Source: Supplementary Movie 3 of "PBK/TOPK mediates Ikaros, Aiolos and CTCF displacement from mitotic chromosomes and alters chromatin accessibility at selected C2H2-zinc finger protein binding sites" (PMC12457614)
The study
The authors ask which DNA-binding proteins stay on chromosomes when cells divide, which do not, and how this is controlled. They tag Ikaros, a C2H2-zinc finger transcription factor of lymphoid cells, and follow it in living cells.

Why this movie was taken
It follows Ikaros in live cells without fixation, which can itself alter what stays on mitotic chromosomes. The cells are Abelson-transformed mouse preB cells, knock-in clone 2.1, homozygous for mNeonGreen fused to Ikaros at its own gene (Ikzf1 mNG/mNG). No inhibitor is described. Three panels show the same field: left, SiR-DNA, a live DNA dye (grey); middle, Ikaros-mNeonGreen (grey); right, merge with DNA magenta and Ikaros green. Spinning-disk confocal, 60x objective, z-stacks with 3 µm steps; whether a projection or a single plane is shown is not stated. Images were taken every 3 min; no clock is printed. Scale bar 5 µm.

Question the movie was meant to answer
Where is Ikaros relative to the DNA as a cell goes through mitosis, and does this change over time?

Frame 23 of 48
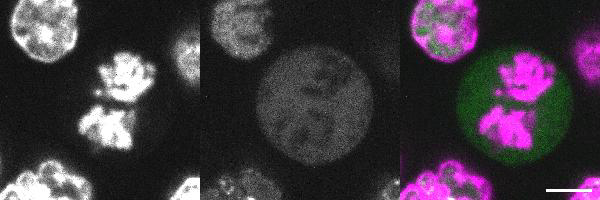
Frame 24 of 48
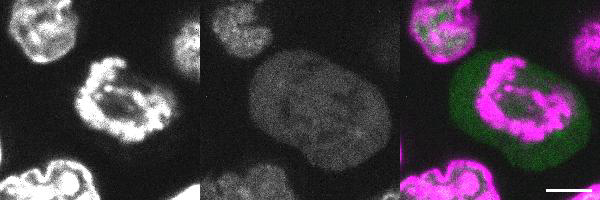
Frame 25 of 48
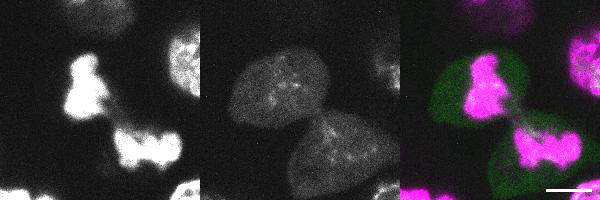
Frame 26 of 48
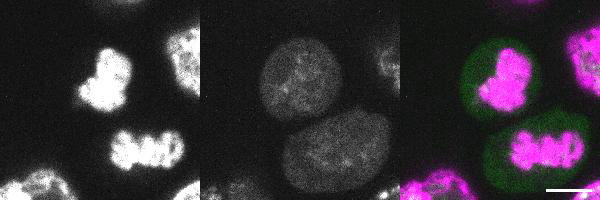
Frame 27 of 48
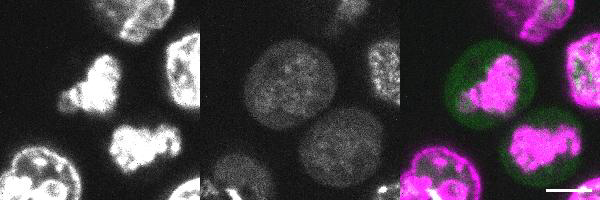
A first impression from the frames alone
Ikaros switches from faint depletion to enrichment on chromosomes within one 3-min interval, with most of the pool still cytoplasmic. Seen: Ikaros is near parity over DNA in frame 24. By frame 25 it is enriched over both separated DNA masses, with bright spots, while both cytoplasms remain filled. Known: zinc-finger linkers lose mitotic phosphorylation gradually at exit. Inference: a switch this fast in both daughters, on still compact chromosomes, fits regained DNA affinity better than nuclear import, and suggests a threshold during anaphase or furrowing.

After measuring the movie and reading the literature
Ikaros returns to chromosomes abruptly as cells divide
In all four filmed divisions, a gene-control protein that is off the chromosomes during division is back on them within one three-minute frame as the two sets separate, while much of it still fills the cell; the source paper already reports this.

What is not tested comes first. These movies contain no import reporter, envelope or centromere marker, no phosphorylation readout, and no sampling finer than three minutes. They can show when and where Ikaros returns, not why.

The return is real. In the main movie Ikaros on DNA relative to cytoplasm goes from 0.91 in frame 24 to 1.48 and 1.57 in frame 25, and a second method gives 0.96 to 1.71 and 1.80. Across the paper's movies, 4 of 4 divisions and 8 of 8 daughters cross from at or below parity to enrichment between consecutive frames. It survives restriction to the brightest DNA pixels, is not saturation or a repeated frame, and is not bleed-through, since bright metaphase DNA is dark in green. About half of the in-plane signal is still off the DNA in frame 25, so 'most cytoplasmic' is narrowed to 'about half'.

That regained binding explains the first jump is well supported, but by the paper's experiments rather than by this movie. Inhibiting PBK in metaphase cells, which have no nucleus to import into, restores binding in one to two minutes; Calyculin A blocks this in 26 of 27 cells (none or very weak), and PBK-null cells never lose it. Active PBK is reported to vanish at anaphase onset in HeLa. One result sits less easily: pooled linker phosphorylation there falls only gradually, in telophase.

The 'threshold' is not supported. In 2 of 4 cells the ratio drifts toward parity before the jump, although tilted chromosomes could also cause that; in the other 2 it does not. In 8 of 8 daughters the ratio ends higher than at the jump while cytoplasm ends lower. A smooth rise lasting minutes, with import or retention added later, fits as well as a switch or better.

The source paper states the finding from these same movies: re-association with pericentric regions in anaphase and telophase, rapidly, before G1. Figure 1a and 1c show it, with spots before any visible furrow in 1c, and Supplementary Figures 1 and 2 extend it. Only a plotted time course of an undisturbed exit is missing in what I opened.

One small remainder: within the DNA the spots become less distinct in 8 of 8 daughters as the median rises. But the median is above cytoplasm from the first enriched frame, and relative to cytoplasm the spots end lower in only 3 of 8. Pole-side placement is weak, 2 of 8 above z = 2. It is a lead, not a result.

Verdict: real, repeated, and already in the source paper.

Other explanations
1. Nuclear import as cause of the first jump: 0.05. For: no envelope marker, and cytoplasm falls already at the jump in Movie 1 (34/39 to 23/29). Against: spots rather than even filling in 8 of 8 daughters, compact DNA, and rebinding in metaphase without a nucleus (Fig. 2a). Import or retention as contributor to the later rise: 0.75; after the jump cytoplasm falls in 8 of 8 daughters by the last frame, apart from a brief rise in the main movie. Not tested with a reporter.

2. Smooth rise lasting a few minutes rather than a switch: 0.8 against 0.15 for a threshold. For: 2 of 4 cells drift toward parity before the jump (main 0.76/0.78, 0.80/0.88, 0.96; Movie 4 0.72/0.77, 0.80/0.72, 0.91/0.82), and 8 of 8 daughters keep rising after it. Against: Movies 1 and 2 show no drift. Tilt could also produce the drift.

3. Focus or geometry: 0.02. For: 3 µm z steps, tilted frame 24. Against: on clipped-DNA pixels only, every measurable pre-jump value is below 1 and every measured frame just after the jump is 1.46-3.80.

4. Bleed-through of SiR-DNA: below 0.01; metaphase DNA is dark in green.

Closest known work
Nearest: PMC12457614, the source (opened). Same movies, same statement, same mechanism. Left as new: only a DNA/cytoplasm time course for four unperturbed divisions, and the later evening-out of the signal.
PMC4359306 (opened at passages): PBK is the linker kinase; it is inactivated at metaphase-anaphase, and linker phosphorylation is lost gradually in telophase in HeLa. Differs: pooled antibody signal, not Ikaros binding. It describes Dovat 2002 on Ikaros linkers (original not opened).
PMC5337899 (abstract only): mitotic linker phosphorylation lowers CTCF DNA binding.
PMC3480639 (abstract only): Repo-Man:PP1 loads on anaphase chromatin; Ikaros not mentioned.

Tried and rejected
My first statement that the drift toward parity does not repeat was too strong: with the better ring measurement it is seen in 2 of 4 cells (main, Movie 4) and absent in 2 of 4.
Ikaros-SiR-DNA correlation in main frame 25 (r 0.36, 0.07) is uninformative because DNA is clipped.
Pole-side test weak: 2 of 8 masses above z = 2.
The first segmentation missed Movie 1 frame 19 and one Movie 4 daughter, truncated another and caught a neighbour in Movie 4 frames 12-14; repeated with rings, the sign did not change. Remaining limits in a check: DNA of main frame 24 and Movie 2 frame 16 is a single mass; Movie 4 frame 15 second mass is 56 pixels; the second Movie 4 daughter was followed only to frame 18.

